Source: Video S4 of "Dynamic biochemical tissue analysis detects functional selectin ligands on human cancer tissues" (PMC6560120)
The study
The authors coat polystyrene microspheres (mean diameter 10 µm) with a selectin or an antibody and perfuse these "probes" over sections of human tissue in a parallel plate flow chamber, at a set wall shear stress, to test whether the tissue carries molecules that bind the probe under flow.

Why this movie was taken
It is one of the colon tissue tests with P-selectin probes; separate movies show control probes coated with human IgG and perfusion with EDTA. The tissue is a fixed, paraffin-embedded, deparaffinised section, listed as signet ring cell colon carcinoma from a 48-year-old patient (one supplementary legend instead says colon mucinous adenocarcinoma, so the tissue type is slightly unsure). Single panel, transmitted light, no fluorescent marker; probes appear as small dark circles over the unlabelled tissue. For the matching figure, probes were perfused at 250,000 per mL and 0.50 dyne/cm². The methods give 10 frames per second for such recordings; the playback speed of this file is not stated. No clock or scale bar is seen in the first and last frames.

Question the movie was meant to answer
How do P-selectin-coated probes behave as they flow over this tissue, and does their behaviour differ between regions of the section?

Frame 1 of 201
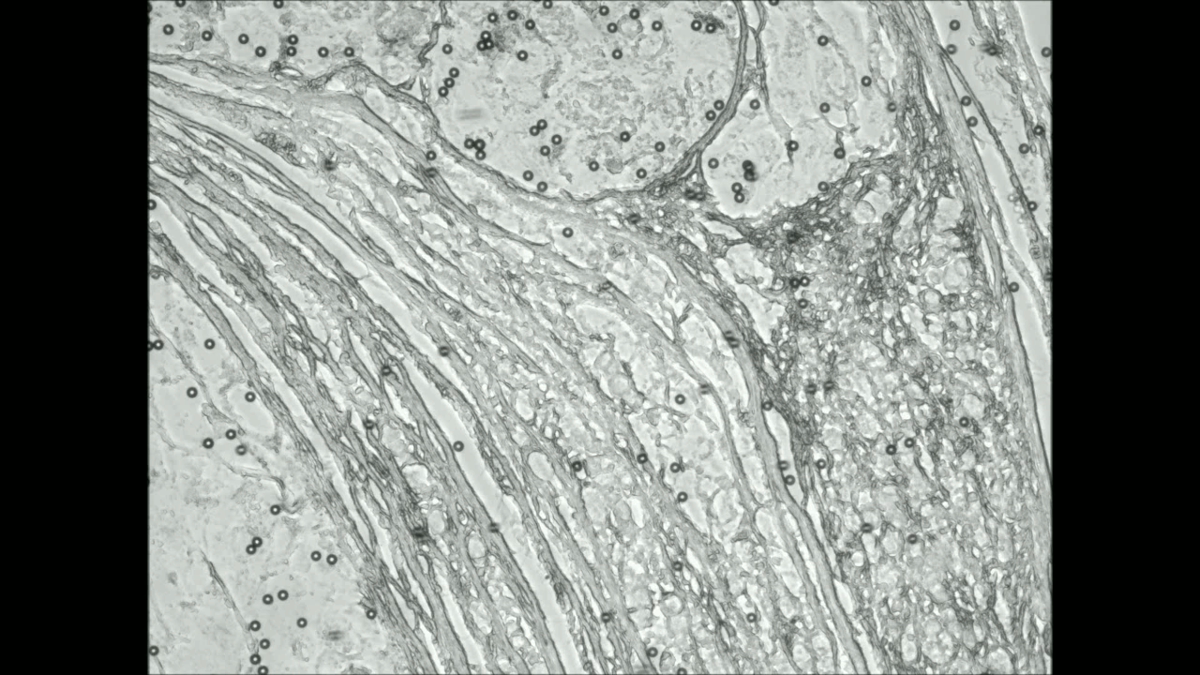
The tissue here is fixed, so nothing in it can respond; what remains to be tested is its preserved surface chemistry. P-selectin normally sits on activated endothelium and platelets, where its lectin domain makes calcium-dependent, quickly formed and quickly broken bonds with sialylated, fucosylated glycans, often on mucin-type proteins. Such bonds let leukocytes roll, and carcinoma mucins can carry similar ligands. The probes reduce this to one receptor on a bead: shear pushes each probe along, and tissue ligands, if present and accessible, should slow, roll or hold it.

The section offers contrasting surfaces. Pale, finely granular pools enclosed by thin septa are probably extracellular mucin, which would suit either listed diagnosis. Long fibrous bands look like collagenous stroma or smooth muscle, and beside them lies a meshwork of rounded profiles, possibly tumour cells among stroma.

Perfusion is already under way, and the probes are unevenly spread. Many crisp rings, some clustered, lie over the pools, while the bands and meshwork carry fewer, several of them smeared into short parallel bars, as expected of probes moving during the exposure. A few smeared probes cross the pools too. Crisp probes are therefore slow or stopped, probably by P-selectin ligands in the pools, but one frame cannot separate rolling from arrest, or specific binding from nonspecific sticking.

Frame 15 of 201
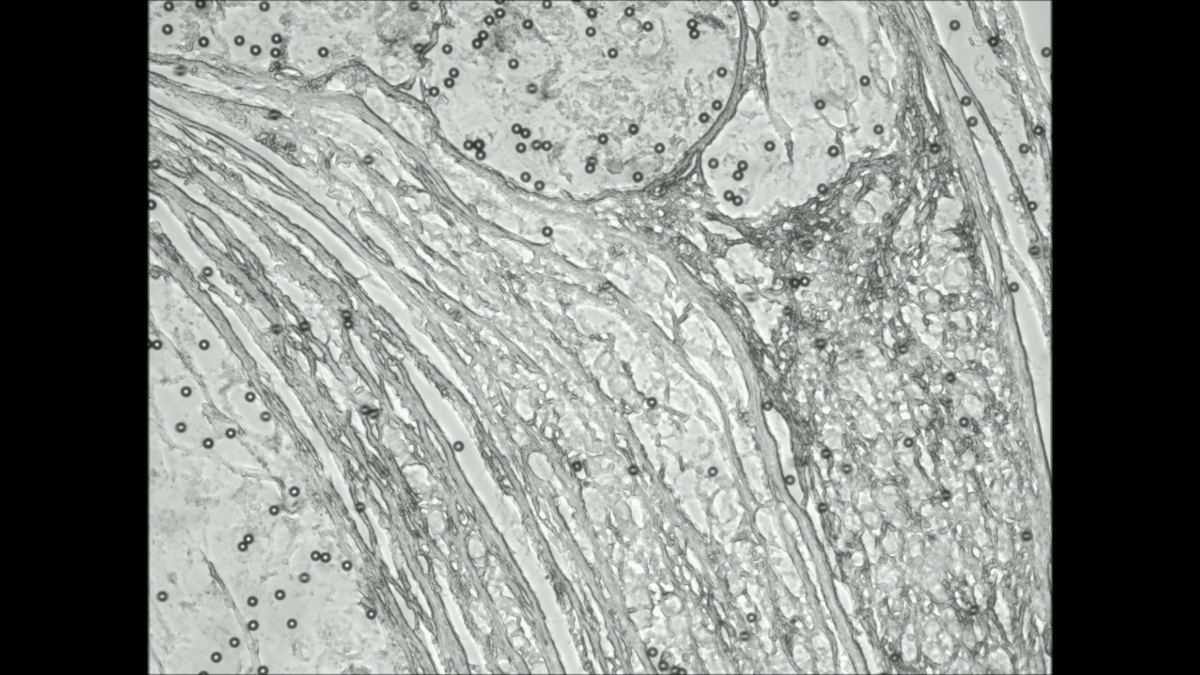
The P-selectin probes now separate into at least three behaviours, all under the same leftward flow. Over the fibrous bands, most are swept past at about four to five probe diameters per frame, and their places empty and refill. In the putative mucin pools, many creep downstream by only one or two diameters over the whole interval, while neighbours barely move. Several fast probes also cross the large pool without stopping.

Fast probes can become slow ones. In the pool beside the bands, two arrive at about four diameters per frame, brake within two frames just inside the upstream margin and then hardly advance, as tethering to ligand there would produce. The slow movement argues against simple permanent sticking. It fits rolling, in which selectin bonds form at the leading edge as trailing ones break, although bead rotation cannot be seen. One slow probe just outside the large pool pauses and then steps, as expected when few bonds carry the load.

The regional contrast is not absolute: another probe creeps over paler tissue between the bands, and a few sit still on bands and meshwork. Ligand or trapped mucin may be sparse there, but nonspecific adhesion could also hold the stationary ones; the IgG and EDTA movies must decide.

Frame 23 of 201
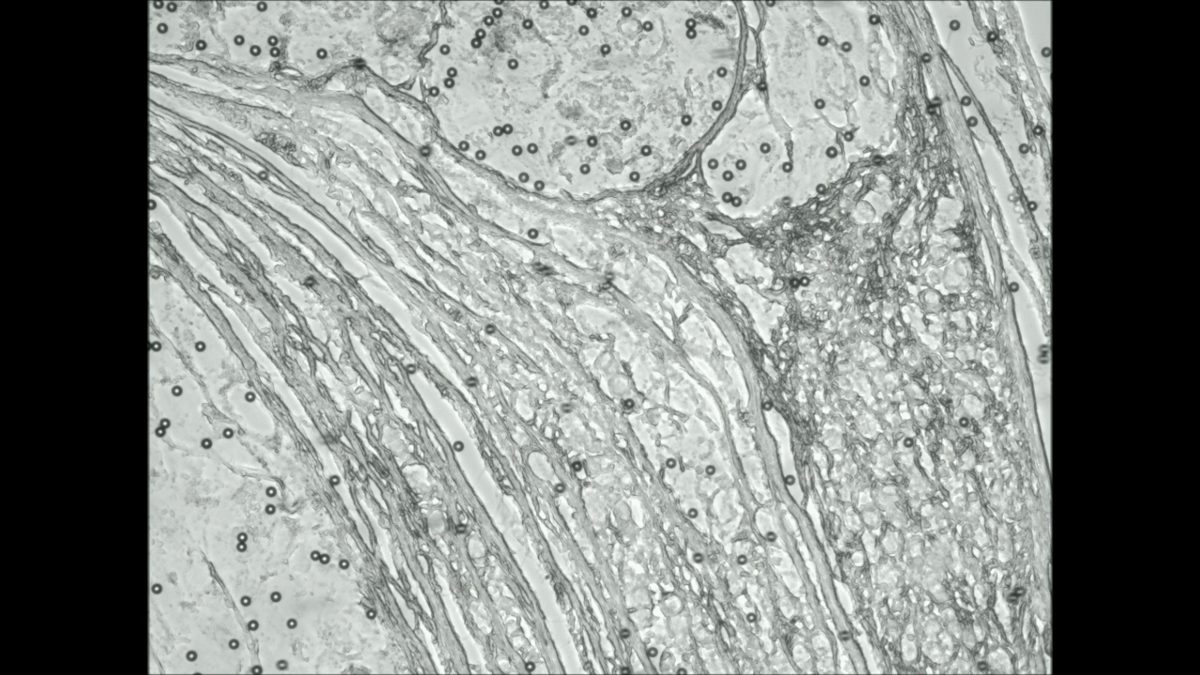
Capture and release of P-selectin probes now run side by side in several places. In the mucin-like pool beside the bands, two probes travelling together arrive at roughly four to five diameters per frame, keep that pace into the pool, then abruptly slow about tenfold and creep on. Such a sudden drop well inside the pool is what a first selectin tether would produce, followed by bonds that form and break. The smaller pool beside the meshwork stops arrivals in the same way, and so does paler tissue between the bands, so some ligand may lie outside the pools too.

Attachment is reversible: in the large pool, one member of a tight group at the downstream margin breaks away at nearly five diameters per frame and leaves the others in place.

Capture is not assured. A second pair runs off the bands across the pool beside them and out of view without slowing, while a neighbour below barely advances. Ligand may be patchy, or that pair may have travelled too high to touch it.

Elsewhere in the large pool probes creep, some by nearly two diameters and others by less than one, whereas many over the meshwork are swept away. The few left there have not moved at all, which looks more like firm or nonspecific sticking than rolling.

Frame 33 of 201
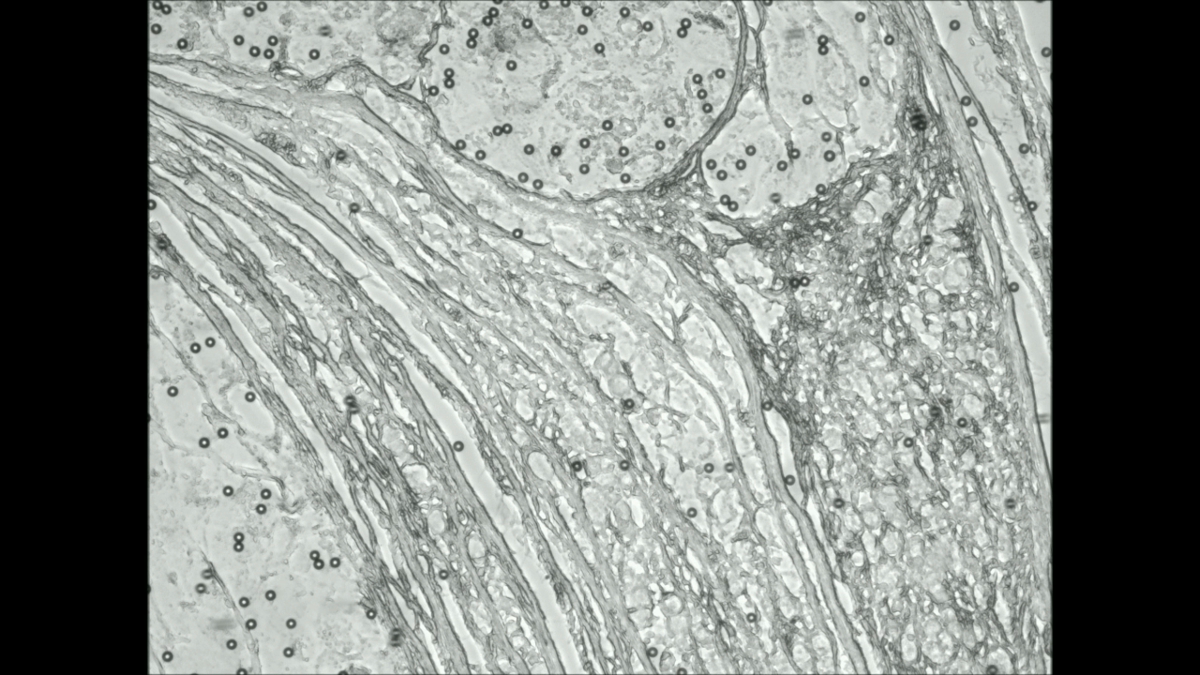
The mucin-like pool beside the bands again catches P-selectin probes from flow, this time at its edge. One crosses the bands at about five diameters per frame, slows within a few frames of entering, and then creeps at less than half a diameter per frame. A second arrives beside a slow pair; one probe of the resulting trio then advances faster than the other two, easing to about half a diameter per frame. Such graded braking fits bonds accumulating under the bead, probably to mucin-borne sialylated glycans.

Capture remains the minority outcome here. At least five probes cross at full speed, one passing close to a resident cluster without disturbing it, so it probably travels above the surface. Height may therefore limit capture as much as ligand does.

The large pool gains as well: three arrivals brake from between two and five diameters per frame to less than half, two of them soon after crossing the septum. Residents there creep another one or two diameters, while probes held on the meshwork stay put. Two probes outside the pools also creep, one beside the large pool and a faster one in paler tissue between the bands, so some ligand or displaced mucin may lie there.

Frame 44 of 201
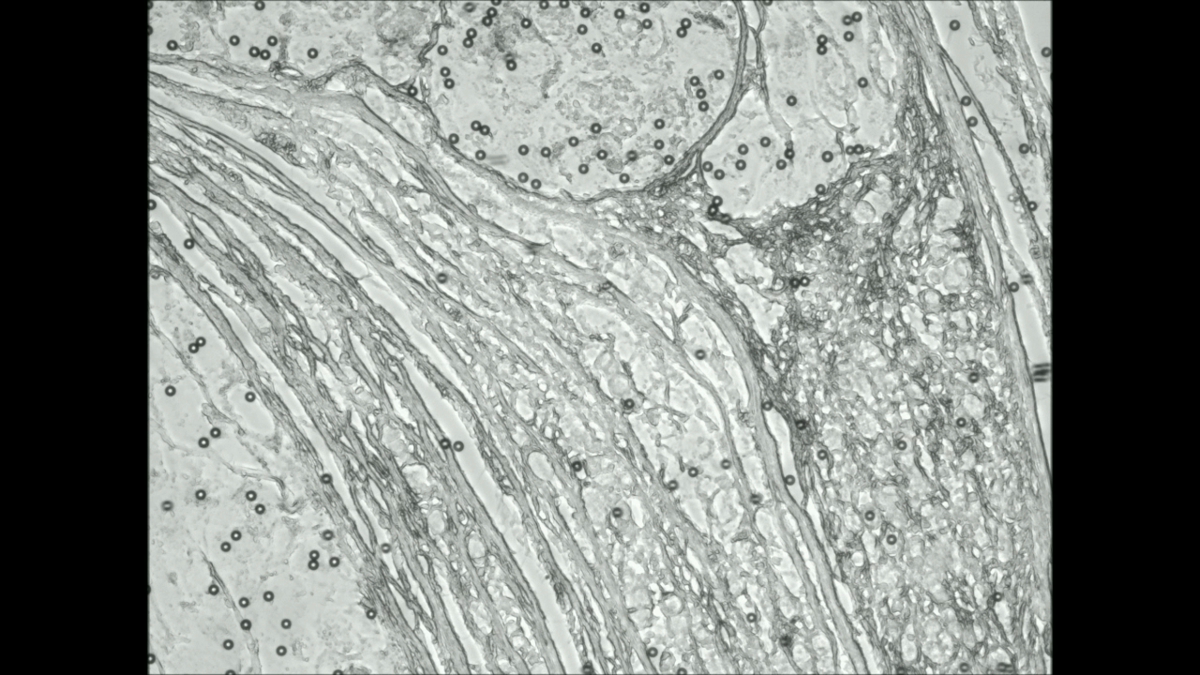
The meshwork now catches P-selectin probes too, so slowing is not peculiar to the mucin-like pools. Two arrive there at about four to five diameters per frame, brake over two or three frames with no neighbour in the way and stay; one of them then creeps forward by about one and a half diameters. Sparse ligand could supply such tethers, although rough tissue could also brake a probe.

The smaller pool, between the septum and the meshwork, gains a pair. It reaches the upstream margin, advances about one diameter, then holds almost still. Braking at the edge suggests the probes met ligand as soon as they touched the pool surface, although a step in surface height there could also help. Another probe crosses this pool and the septum into the large pool at about four to five diameters per frame, and a smeared cluster passes over both pools without stopping, so contact is still far from certain.

Residents move unevenly: one pair in the large pool advances one to three diameters while several neighbours stay put, and beside the bands a trailing probe closes on a slower one. Under shared flow, that probably reflects patchy ligand density or bond number. The older probes held on the meshwork remain fixed as others pass, more like firm or nonspecific adhesion than rolling.

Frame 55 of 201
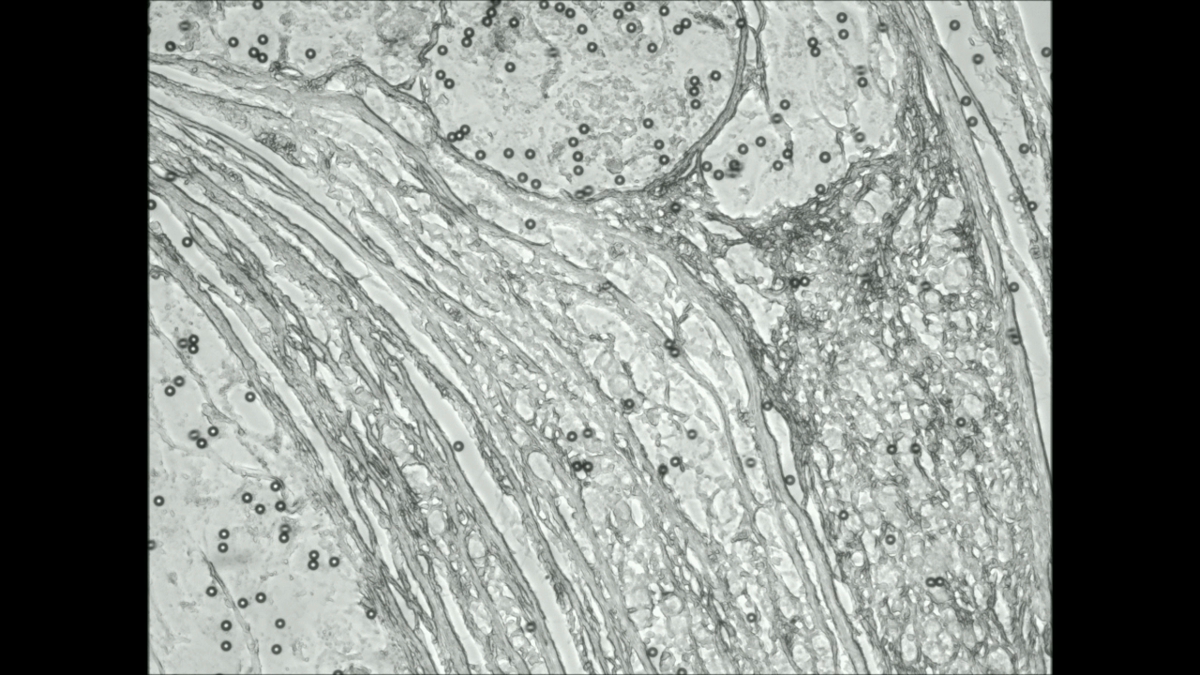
The smaller mucin-like pool now loses probes it had caught, showing that attachment there is reversible. The pair that stopped at its upstream margin holds, advances to line up with a resident in a row of three, pauses again, and is gone by the end while the resident stays. A few short-lived P-selectin bonds failing under load would explain this, although a passing probe could have dislodged the pair. Two more probes leave the pool's downstream corner one after the other. The first travels at about four diameters per frame until fibrous tissue beside the large pool brakes it within a frame or two, so ligand or displaced mucin may lie there as well.

In the large pool, a creeping pair advances up to about two diameters and closes on a probe that has stayed put beside the septum, forming a row of three. Others creep about one diameter. Neighbouring probes thus differ in hold strength, probably through bond number or local ligand density.

The pool beside the bands contains new arrivals, some still smeared, so their capture is not yet established. On the meshwork one probe creeps more than two diameters, and another stops for about five frames and then leaves, so contacts there are weaker and fewer but not all fixed. Most probes over bands and meshwork still pass.

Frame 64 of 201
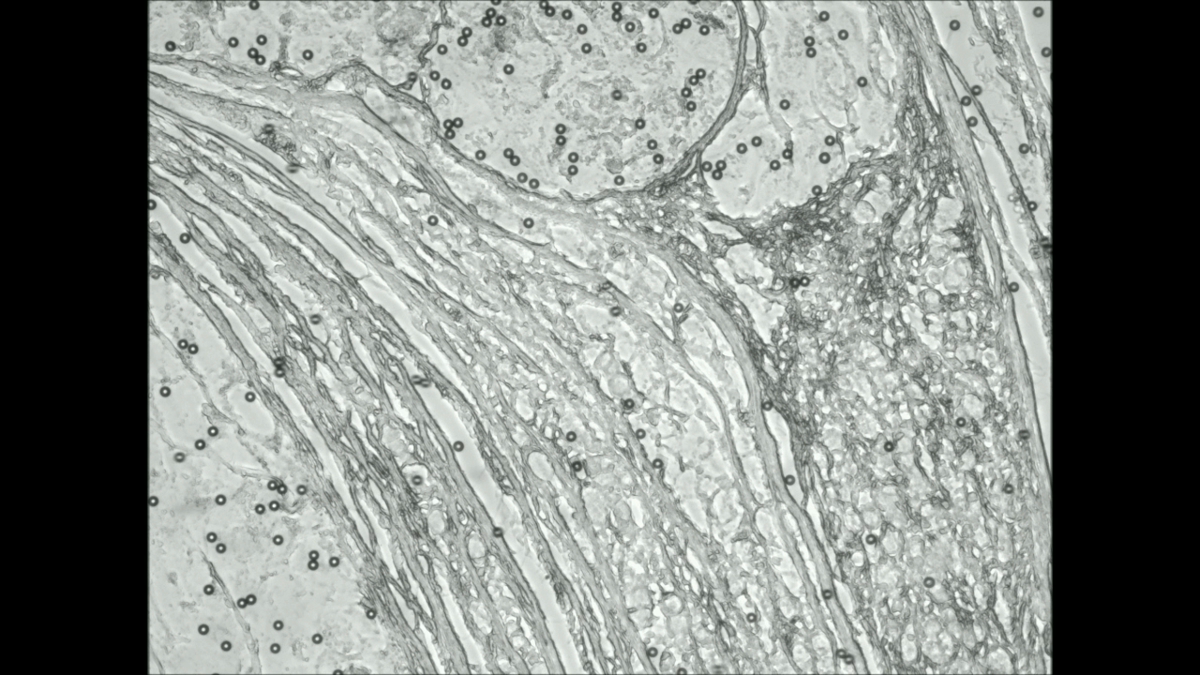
Fibrous tissue just outside the large pool catches a second P-selectin probe from flow, soon after the probe left the smaller pool, so capture there is repeatable and not confined to mucin-like areas. The probe arrives at about four diameters per frame, passes the nearly stationary one caught earlier, then drops roughly tenfold and creeps on. Continued slow movement favours selectin tethering over firm sticking. Leaked mucin or local ligand could supply the bonds, though rough tissue or nonspecific contact could also slow it. Two arrivals in tissue between the bands brake in the same way.

Most probes over the bands still pass. A tight cluster crosses them at a steady four diameters per frame, while blurred probes elsewhere move about twice as fast, consistent with travel higher in the shear flow, where tissue ligands are out of reach.

Residents of the large pool still creep unevenly, one closing on a neighbour that stays put. On the meshwork, one probe creeps nearly two diameters and a pair held for most of the interval ends as a single probe, so attachment there, too, can be mobile and reversible.

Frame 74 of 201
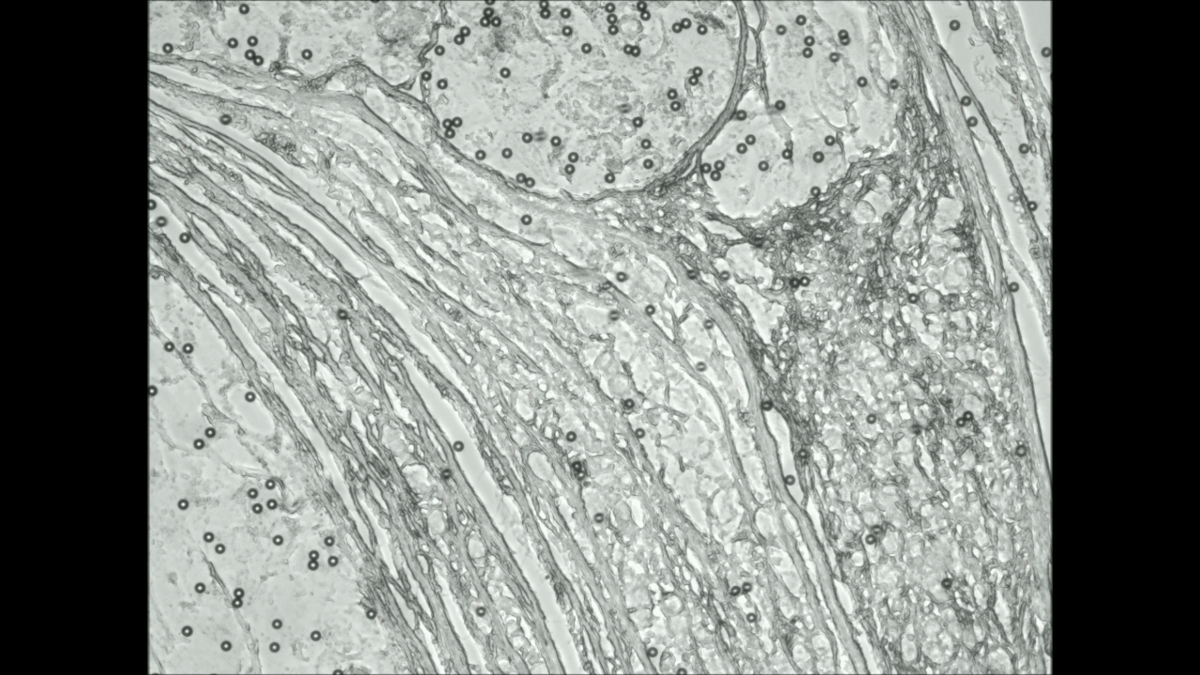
The meshwork continues to gain and lose P-selectin probes, so binding there is sparse but dynamic. One incoming probe stops against a long-held resident, and the two remain side by side, unmoved, for the last few frames. The resident probably obstructed it or slowed the flow locally, so this arrest need not mean that the tissue beneath carries ligand.

Farther downstream, a held probe starts to shift as another passes close by, speeds up over four frames to more than three diameters per frame, then stops at the meshwork edge beside the open cleft and holds. A nudge or disturbed flow could have broken its few bonds, but spontaneous release is equally possible. This slip and renewed stop differ from the steadier creep over the pools, although meshwork probes have crept too; few bonds or weak nonspecific contact could explain them.

In the pool beside the bands, one probe advances almost four diameters over the interval while several neighbours barely move. Ligand density or bond number therefore probably varies within this pool too. Most probes over the bands still pass.

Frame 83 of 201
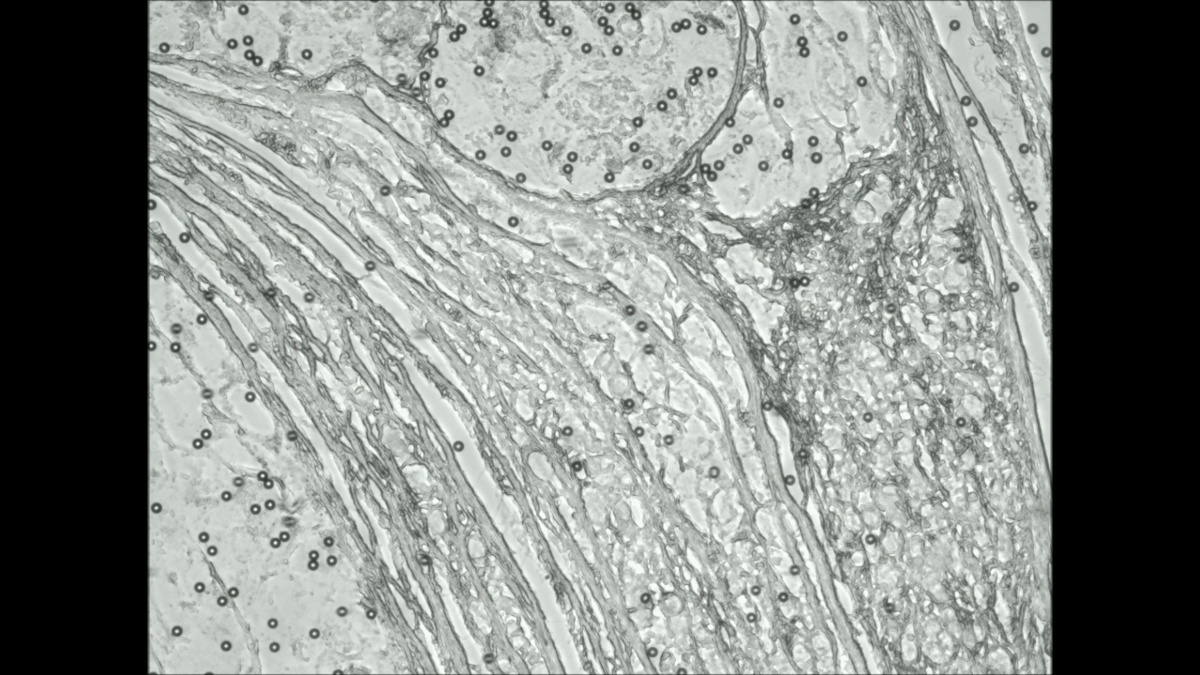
The large mucin-like pool again releases a P-selectin probe, the mirror image of capture. Two neighbours hold almost still at its downstream margin; then one leaves, crosses the septum and moves over fibrous tissue at about three and a half diameters per frame, while its partner stays. Failure of its last few bonds would explain so abrupt a change, though contact with another probe could have helped. It later slows by about half, perhaps through fleeting contact with the tissue.

The same pool is refilled as it loses: three arrivals brake from about four diameters per frame to half or less. Residents creep at most about one and a half diameters over the interval, and others hold. A fast probe passes close to this slow population at about four diameters per frame, so failed capture remains common.

Over the fibrous tissue, a newcomer stalls on a small tissue spur near a slow resident, then both advance more quickly. Such stop-and-go movement suggests few or weak contacts there, and the spur itself may have obstructed the probe. On the meshwork, the probe halted beside the open cleft still holds, supporting arrest rather than rolling.

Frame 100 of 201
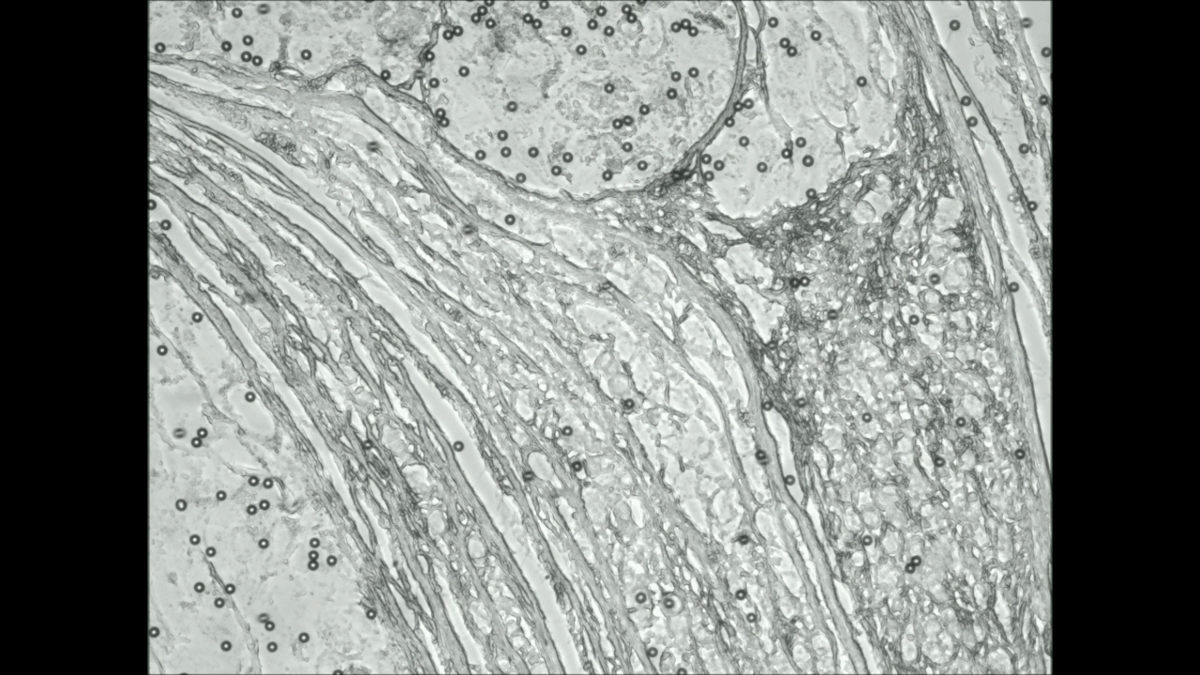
The mucin-like pools keep exchanging P-selectin probes with the flow. In the pool beside the bands, a probe draws ahead of its partner, creeps on and then breaks away at nearly four diameters per frame. Later a newcomer reaches a resident, travels several diameters past it, then slows to well under one diameter per frame. Such braking deeper in the pool favours fresh tethers over obstruction by the resident. This newcomer has an off-round bright core, which changes tilt while the probe advances and keeps it when the probe pauses. A probe turning over the surface would look like this, so it offers a hint of rolling.

In the large pool, a newcomer strikes a row of residents and one of them apparently leaves with it; a few frames later one of the two stops again while the other is swept on. Collision can thus break attachments that soon re-form. Some residents creep one to two diameters and others hold.

The meshwork again carries slow movement: a pair advances at roughly one third of a diameter per frame. Sparse ligand could contribute, though weak nonspecific drag remains possible.

A probe held between the bands stays fixed as another passes almost against it, as a firmer, possibly nonspecific, attachment would allow.

